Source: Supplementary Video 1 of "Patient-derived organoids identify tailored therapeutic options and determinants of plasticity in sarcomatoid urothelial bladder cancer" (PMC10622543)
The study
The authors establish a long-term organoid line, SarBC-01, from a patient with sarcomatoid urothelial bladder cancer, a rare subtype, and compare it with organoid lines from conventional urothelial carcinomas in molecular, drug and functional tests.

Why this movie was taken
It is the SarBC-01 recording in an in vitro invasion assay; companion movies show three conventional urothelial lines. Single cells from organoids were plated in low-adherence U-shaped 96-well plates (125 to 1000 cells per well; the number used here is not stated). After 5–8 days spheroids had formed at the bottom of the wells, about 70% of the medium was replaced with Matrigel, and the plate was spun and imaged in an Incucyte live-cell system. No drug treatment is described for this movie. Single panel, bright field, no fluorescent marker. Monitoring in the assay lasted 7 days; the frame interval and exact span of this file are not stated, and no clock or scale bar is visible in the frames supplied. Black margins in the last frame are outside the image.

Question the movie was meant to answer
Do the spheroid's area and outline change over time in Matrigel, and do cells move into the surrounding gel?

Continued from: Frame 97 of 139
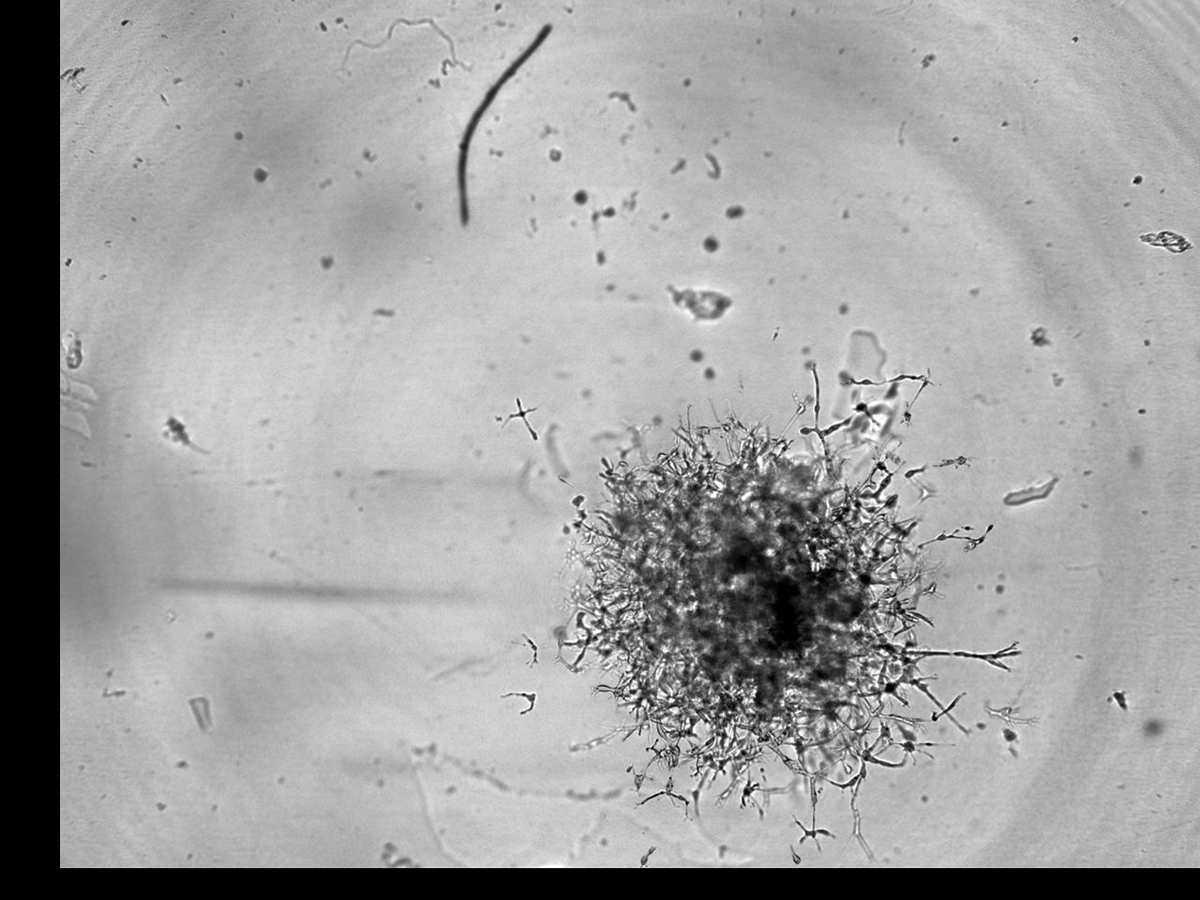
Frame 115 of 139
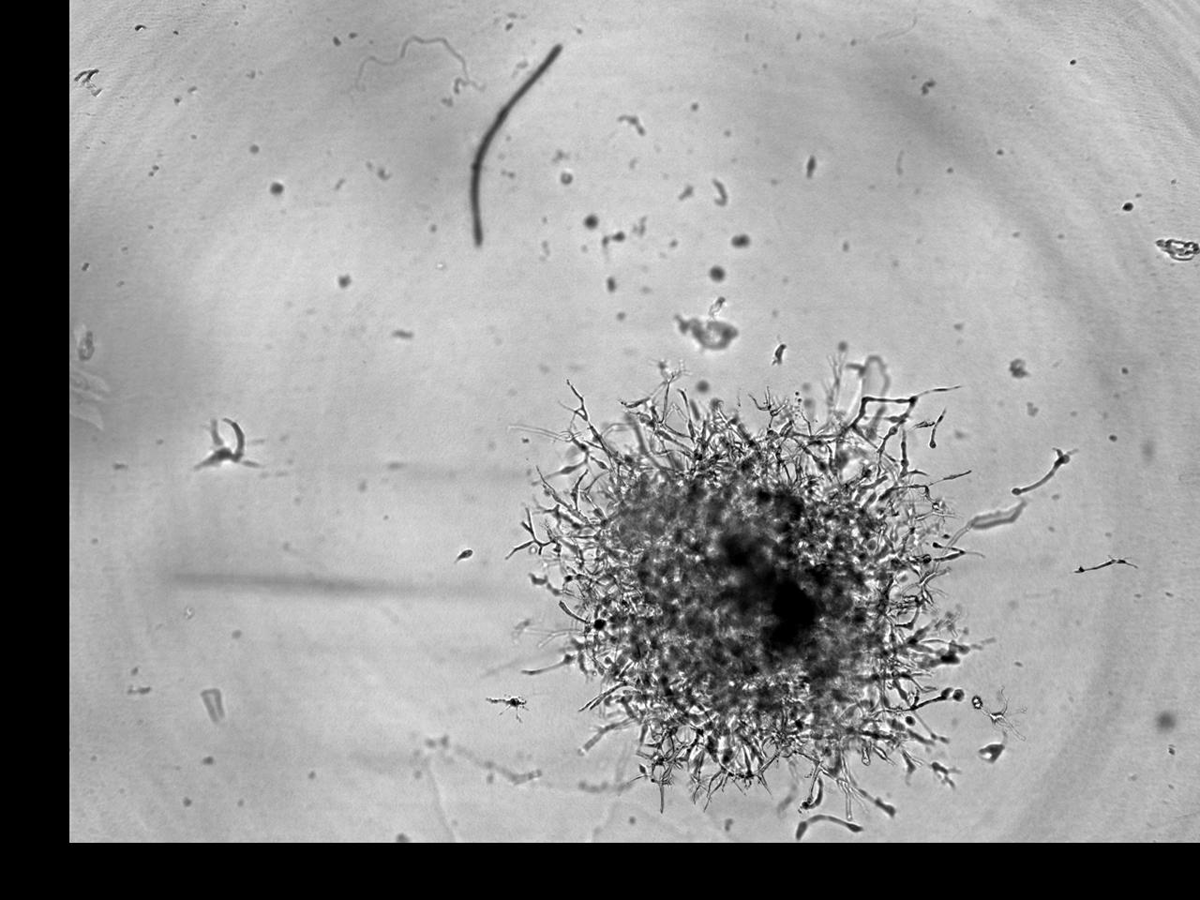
The distant cell cluster is alive and has only paused. This weakens the injury reading of its compact, granular form in the last note. It sends a process toward the spheroid, and a second body moves out along it while staying linked. Both branch widely into the gel, then pull back together into a compact, arched form. Protrusion followed by actomyosin recoil probably explains this cycle, which brings only modest net movement toward the spheroid.

The spheroid's front now advances clearly, most on the upper flank and the one facing that cluster, where radial branched spindles overtake the curved debris. The cross-shaped cell there is rejoined to the mesh, by its own movement, the advancing front or both. On the opposite flank the long forked strand is lost, while a thin spindle leaves the rim and travels quickly outward. Above it, a two-bodied chain now stands clear, perhaps two cells still attached. The elongated debris beside it is pulled inward, so outward escape and inward matrix traction continue together.

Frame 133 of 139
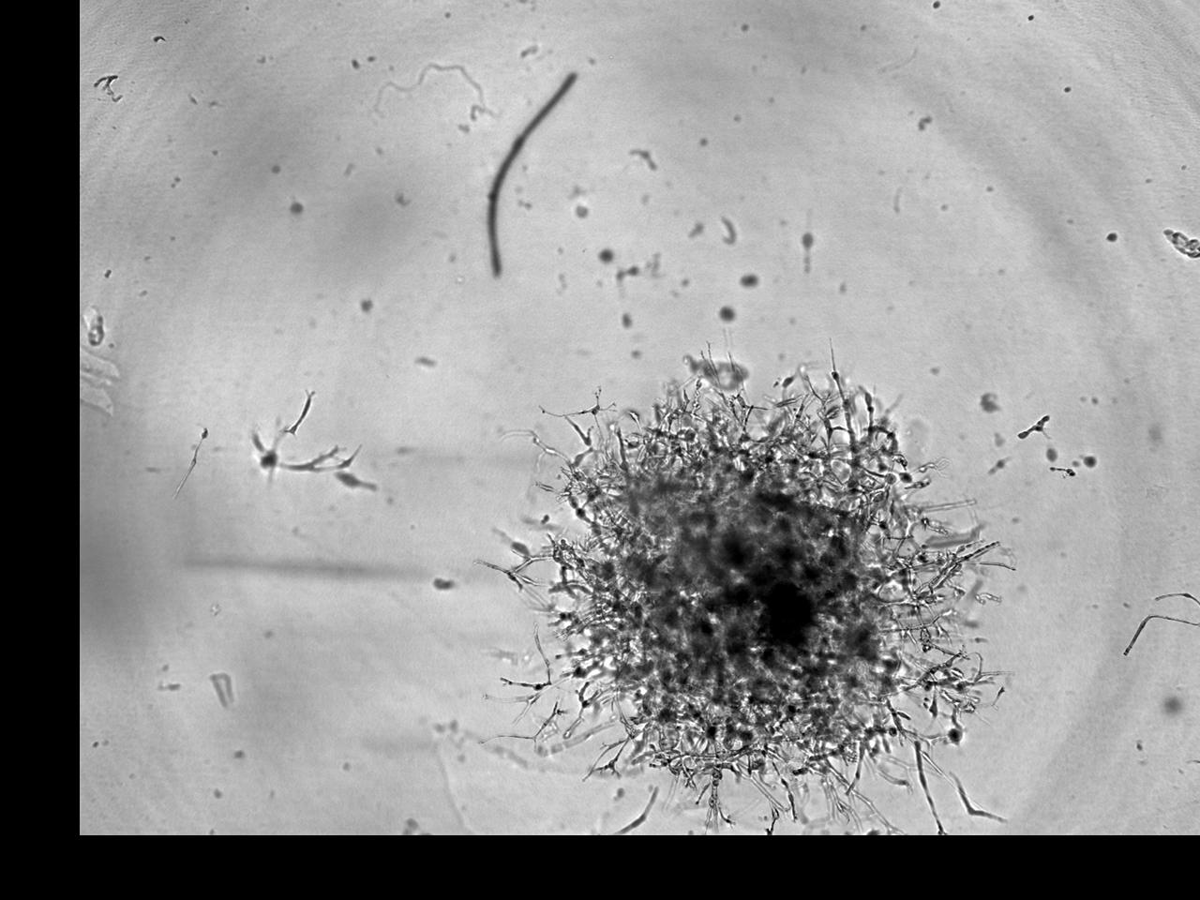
The distant SarBC-01-like cluster now disperses. It unfolds from its arch and extends a long process away from the spheroid. One upper arm shrinks into a compact, dark body at frame 122, and two small cells then emerge above the cluster and draw apart. One travels outward as a thin spindle, while the other lengthens but stays close. A branched chain still reaches toward the spheroid, so the cluster holds more than the two cells I counted earlier. Division is a likely source, and the compact stage fits it, though hidden or recruited cells are possible and no mitosis is resolved here. Weak junctions probably give way as cells pull in different directions.

On the spheroid's opposite flank, the spindle that had left the rim parts into two cells at frames 120–121. There is no rounding, so it was probably two cells in file. One becomes a long bent cell probing far out; the other turns back toward the detached chain, which stretches, then gives way to several separate short bodies, some rounded. Across the gel a small escaped cell near the cluster also rounds up at frame 121 but spreads again as one cell, so rounding alone does not prove division. Long strands also extend below the core.

The front reaches the sheet above and overtakes the elongated debris beside it, although the covered area hardly grows. Debris around the spheroid converges on it, even quite far away, consistent with a widening field of gel traction as invasion continues.

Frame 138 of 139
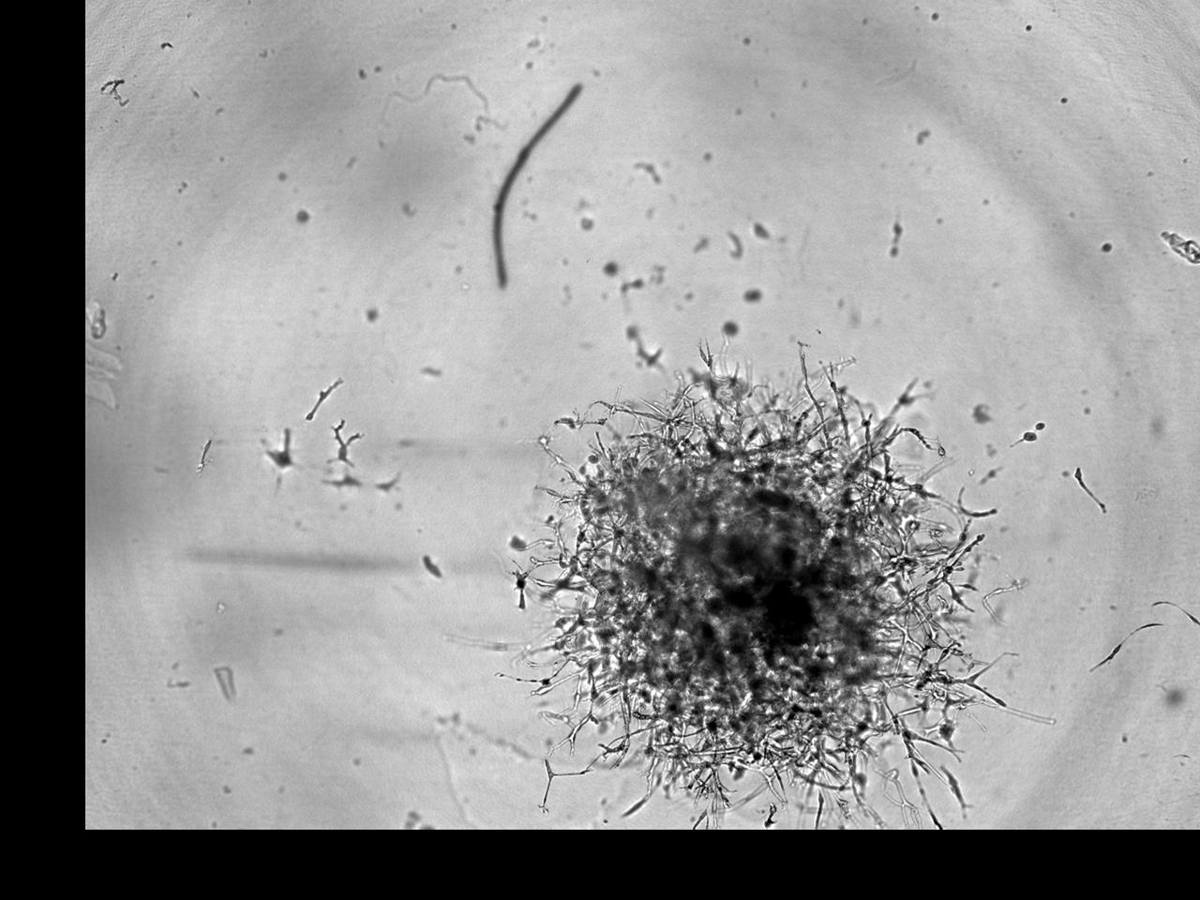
The distant SarBC-01-like cluster completes its break-up. The upper spindle loses contact first. The chain facing the spheroid then thins and parts, leaving the star-shaped cell, a small branched cell and two low, spindly bodies lying apart, though faint links could persist. Weak junctions under opposing actomyosin pull remain the likeliest cause. The outermost spindle lengthens and shortens with little net travel, so protrusion alone does not ensure movement.

Between this group and the spheroid, a compact oval body throws out a process, bends into a V and rounds up again, so it is a living, probing cell. On the nearby rim, one elongated cell also becomes compact and another becomes star-shaped; retraction is more likely than division, as no daughters appear.

Across the spheroid, a spindle beyond the rim moves outward, and the long bent cell straightens. The front changes little in extent: a long strand extends beside the core while strands below it retract, and spindles envelop the sheet above. Invasion is still active, with no sign of a plateau in cell motility.

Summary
SarBC-01 cells packed in a spheroid invade Matrigel by extending, gripping and pulling. Protrusion probably depends on actin, and retraction and gel traction on actomyosin acting through integrins; none of these molecules is labelled. No clock is shown, so times are frame numbers. At frame 1 a dense core carries a short, spiky fringe. Escape starts early: a strand tip breaks away at frames 7–8 and survives as an isolated cell. By frames 16–44 the fringe has become a branched mesh of linked cells, drawing nearby debris inward, and a further strand breaks free. Through frames 45–79 individual strands extend and retract while the front advances; some separated cells rejoin. One cell leaves the rim near frame 60, travels to a distant fibre, rounds up at frame 75 and is two cells at frame 76; by frame 97 they have reeled in the fibre. Single-cell escape becomes more frequent by frame 97, and the front advances clearly to frame 115, then slows. By frame 138 spindles radiate on all sides, separate cells lie beyond the rim and the distant cluster has dispersed. The inner mesh has thickened and darkened, suggesting that cell division accompanies migration.

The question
The movie answers both parts clearly for this one spheroid. Its area increases: the mesh, measured without most loose spindles and debris, covers about 1.8 times its starting area at frame 16, 2.8 times at frame 44, 4 times at frame 63, 5 times at frame 79, and 7 times at frames 115–138, a 2.7-fold increase in equivalent diameter. Its outline changes from a small spiky ball to a broad mesh with radial spindles. Cells enter the gel as connected strands (throughout) and as separate cells (from frame 8). The area grows by only about 2–5% after frame 115, though some lower spindles leave the view; motility continues. The movie cannot give rates per hour or apportion growth between division and migration. In the companion movie of one conventional line, UroBC-01, the spheroid grows about fourfold in area but stays a compact ball with no comparable strands. That contrast fits stronger invasion by SarBC-01, but one spheroid each is not a comparison; replicates are needed.

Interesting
1. Cells detach, and some rejoin (frames 34–39, 48–63, 97–103). Junctions may be weak but re-formable, allowing switching between collective and single-cell invasion. Confidence is moderate, because thin links may be out of focus. Test with sparse membrane labelling, three-dimensional imaging and cadherin perturbation.

2. Debris above and on both sides of the spheroid, including the distant curved fibre, moves toward it relative to fixed well marks, whereas debris around the UroBC-01 ball stays almost still. Long-range traction could remodel the gel and guide invasion. Confidence is high for local pulling and moderate at distance: approach from opposite sides argues against simple sliding, but the SarBC-01 spheroid itself shifts by over half its starting diameter relative to the well marks, so gel sliding or settling may contribute. Test with embedded beads, cell-free gels and myosin inhibition.

3. An escaped cell divides far from the spheroid and gives rise to a contractile group that later disperses (frames 60–138). Isolated cells may survive, divide and seed new invasion. Confidence is high for motility and for the division at frames 75–76, where rounding is followed at once by two bodies, but only moderate that later cells in the group are its descendants. Test with nuclear-reporter lineage tracking and shorter frame intervals.

